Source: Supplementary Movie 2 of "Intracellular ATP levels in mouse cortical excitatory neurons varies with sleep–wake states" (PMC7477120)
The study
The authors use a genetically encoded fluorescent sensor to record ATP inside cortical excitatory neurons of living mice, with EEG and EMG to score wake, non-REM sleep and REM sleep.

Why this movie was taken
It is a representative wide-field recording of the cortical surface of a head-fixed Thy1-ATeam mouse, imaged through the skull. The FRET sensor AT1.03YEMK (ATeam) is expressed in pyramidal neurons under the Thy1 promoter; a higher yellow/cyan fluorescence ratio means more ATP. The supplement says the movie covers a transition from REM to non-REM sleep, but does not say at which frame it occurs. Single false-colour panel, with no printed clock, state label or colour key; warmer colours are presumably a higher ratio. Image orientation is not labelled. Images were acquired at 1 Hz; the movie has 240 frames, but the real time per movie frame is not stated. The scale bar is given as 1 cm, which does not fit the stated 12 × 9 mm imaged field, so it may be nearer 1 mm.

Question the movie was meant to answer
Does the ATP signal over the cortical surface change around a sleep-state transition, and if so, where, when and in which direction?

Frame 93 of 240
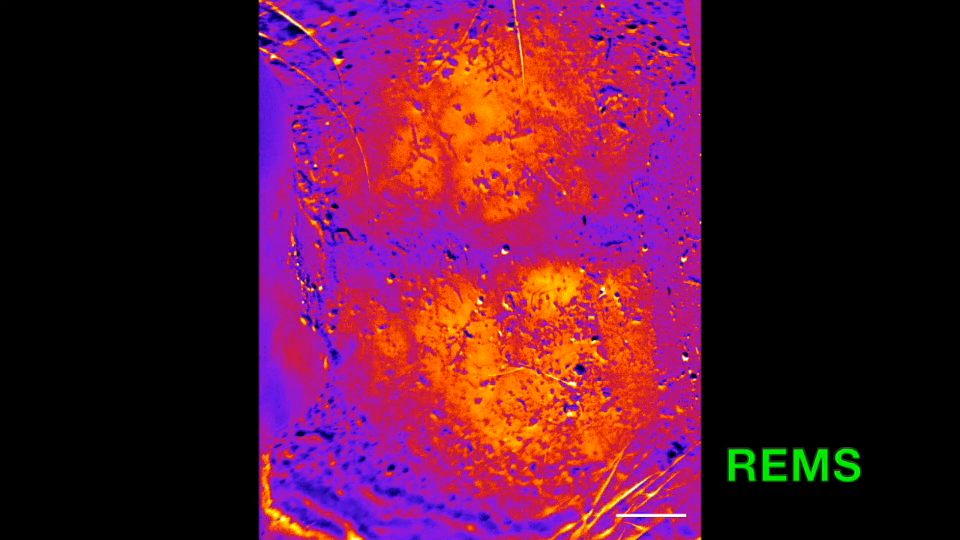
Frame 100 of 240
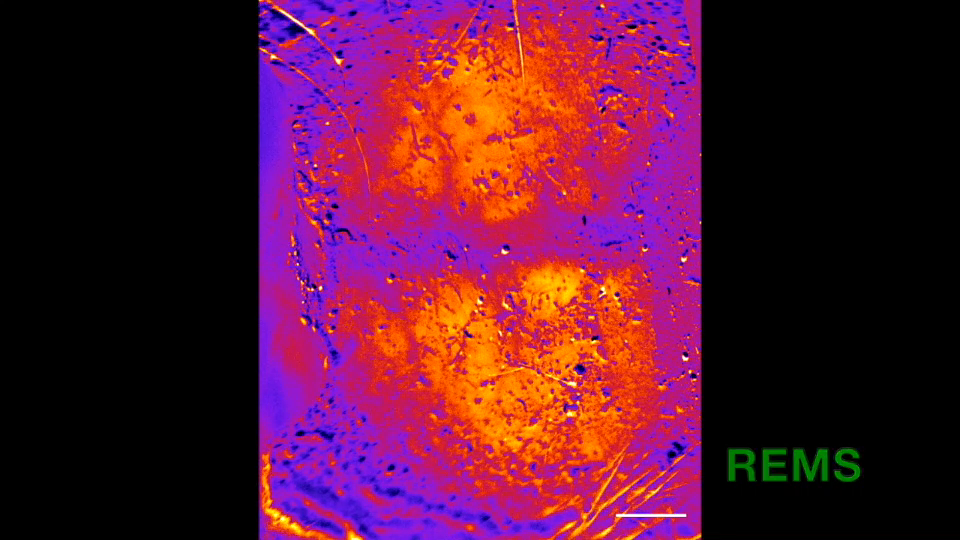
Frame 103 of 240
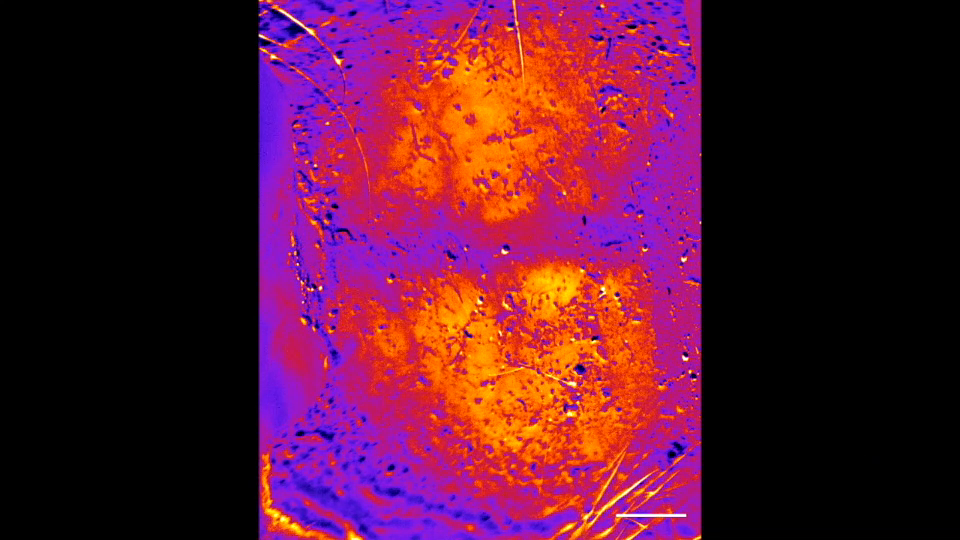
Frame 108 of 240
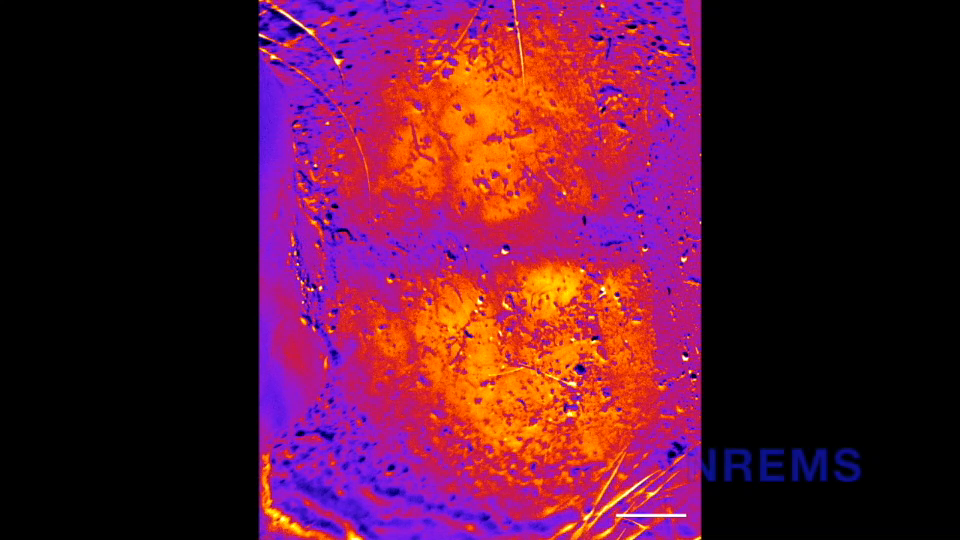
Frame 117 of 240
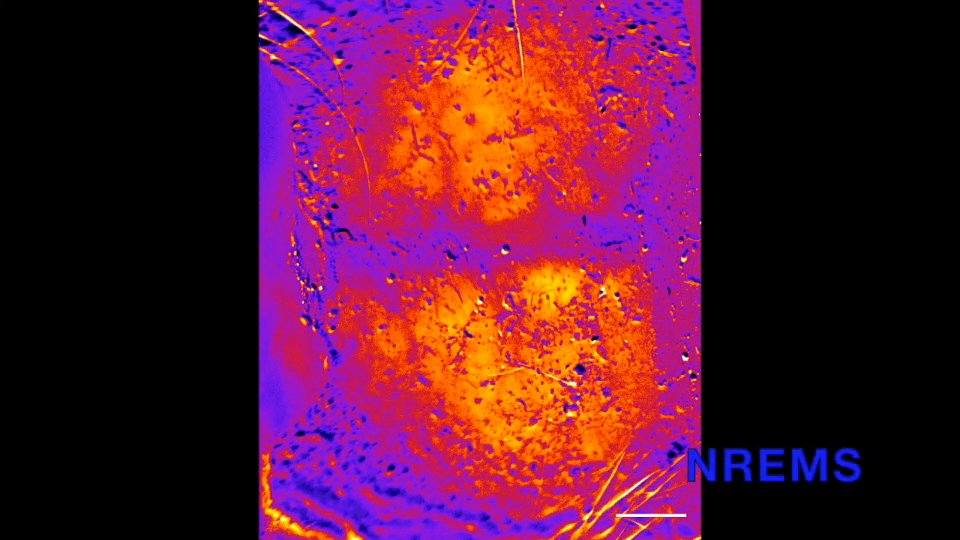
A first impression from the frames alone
ATP signal recovers before the labelled end of REM, and much faster than it fell. Seen: the ratio falls from about frame 21 to a minimum near frame 85, then climbs steeply from frame 87 while the REMS caption is still at full strength. It is near its opening level by about frames 92 to 102 depending on region, and NREMS appears only from about frame 105. Onset coincides with the REMS caption, but exit leads it, so the signal is not a simple slow follower of the scored state. Known: brief arousals that constrict cortical arteries often end REM in mice. Inference: either REM-related demand stops abruptly inside scored REM, or an unscored arousal or vasoconstriction resets the ratio. Coarse scoring epochs and caption fading could create some of this lead.

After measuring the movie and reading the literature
Brain ATP signal rebounds before labelled REM end
In one recording from one mouse, a brain-wide ATP signal that sank during REM sleep shot back up about 16 seconds before the movie's label says REM ended; a brief awakening that the label skips is the likeliest reason, but no brain-wave or muscle record is available to prove it.

The test that would decide the cause, second-by-second EEG/EMG at this exit, cannot be run from published material. What can be settled is the timing, in one exit from one recording.

During REM this mouse's cortical ATP ratio sinks slowly, then rebounds. The rebound begins under a full-strength REMS caption: hinge fits place it at frame 85-87, all six cortical regions clear noise by 89-90, and the opening level returns between frame 92 (right anterior) and 101 (posterior). My assumed colour table fits poorly, but the raw green channel shows the same fall, rebound and overshoot. The caption boundary is about frame 103. The middle of the fall takes 24 frames, that of the rise four. The fall, contrary to the first reader, does not start crisply with the label.

The clock is firm. Fig. 4e's NREM-to-REM panel is this recording: digitised traces match frames 1-86 at zero offset, r about 0.99. One frame is one second, the REM-onset caption is accurate, and the lead at exit is about 16 s. The figure stops just before the rebound, so the paper plots the fall but not this exit.

The lead did not repeat: in Movie 1, the only other REM exit, the rise sits on the label. I infer that an uncaptioned arousal ended REM here (about 60%). The rise resembles the REM-to-wake exit, overshoots the NREM level, and is followed by restless sleep: edge motion in 0 of 76 frames before, 4 of 16 during, 25 of 137 after. Methods also say no REM-to-NREM sequence met criteria, although that may concern photometry only.

The evidence against is real. No movement is detected at the onset itself; in Movie 1 motion follows the rise and is much heavier; Movie 1's scored REM also contains motion that leads small ratio changes without ending REM; and Movie 3 rises partly within REM without motion. A late label (20%) or true recovery within REM (12%) therefore remain open. A ratio movie also cannot exclude blood-volume or pH contributions, since REM dilation reverses within seconds on waking.

The nearest study, with a blood-volume correction, already reports ATP low in REM and rapidly restored on awakening, and the source reports prompt recovery at REM-to-wake. What is left as new is a 16-s disagreement between ATP and caption at a single exit: a caution about using these captions as ground truth, and weak evidence for new physiology.

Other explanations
A. REM gave way directly to NREM near frame 87 and scoring or caption is late: 20%. For: abrupt change; no strong motion at onset; one caption could be misplaced. Against: four 4-s epochs is large; overshoot; the captions agree with the figure at REM onset and, on the step alone, in Movie 1.
B. The ratio truly recovers while EEG/EMG is still REM: 12%. For: the label; partial within-REM rises in Movie 3; weak motion at onset. Against: complete and overshooting; no such lead in Movie 1; Supp. Fig. 6 shows only a small rise in the last epoch before wake.
C. Caption fade creates the whole lead: 5%. Rise starts 5-6 frames before the fade, and the checked boundary sits at the end of a fade.
D. Codec, display, drift or motion optics make the rise: 3%. Against: raw-channel agreement, six ROIs, small margin change, figure match before the exit.
Separate question, what the ratio reports: blood volume or pH could contribute substantially (25-30%); ratio-only data cannot test this. Known: REM blood volume reverses within seconds on waking; sensor pH curve and reviewer concern. Against: a later study correcting with directly excited YFP still finds ATP low in REM and quickly restored on awakening.

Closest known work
PMC13408869 (opened, passages; nearest): wide-field Thy1-ATeam with directly excited YFP control; neuronal ATP falls in REM and recovers rapidly upon awakening. Same fall and fast recovery; no exit captioned REM-to-NREM and no lead over the score found in passages read.
PMC7477120 (opened, source): same asymmetry for REM-to-wake.
PMC7758068 (opened, passages): REM blood volume and arterioles reverse within seconds on waking; REM usually followed by awakening, REM-to-NREM too rare to quantify. No ATP.
PMC9941497 (opened, passages): vasoconstriction on awakening after REM and in microarousals. Vascular.
PMC9881222 (opened, passages): inhibiting serotonergic neurons attenuates the ATP rise on awakening from REM.
Left as new: one REM-to-NREM-captioned exit whose ATP ratio recovers about 16 s before the caption boundary.

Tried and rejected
Constant caption offset: contradicted by Fig. 4e boundary at frame 19.8. Fade as whole lead: rejected by timing. Exact colour-table recovery: failed (residual 20), replaced by a raw-channel check that agrees. Keyframe jump at 91: after onset. Motion as optical cause: shift < 0.15 px and no event above 3 MAD in 86-90. Motion as proof of arousal: not specific, since Movie 1 REM contains motion too; kept as support only. Fine-structure match of Fig. 4e right with Movie 1: failed; only the step aligns. Within-REM null: Movie 1 up to 2.1 and Movie 3 up to 2.9 per 6 frames v 5.9 here.

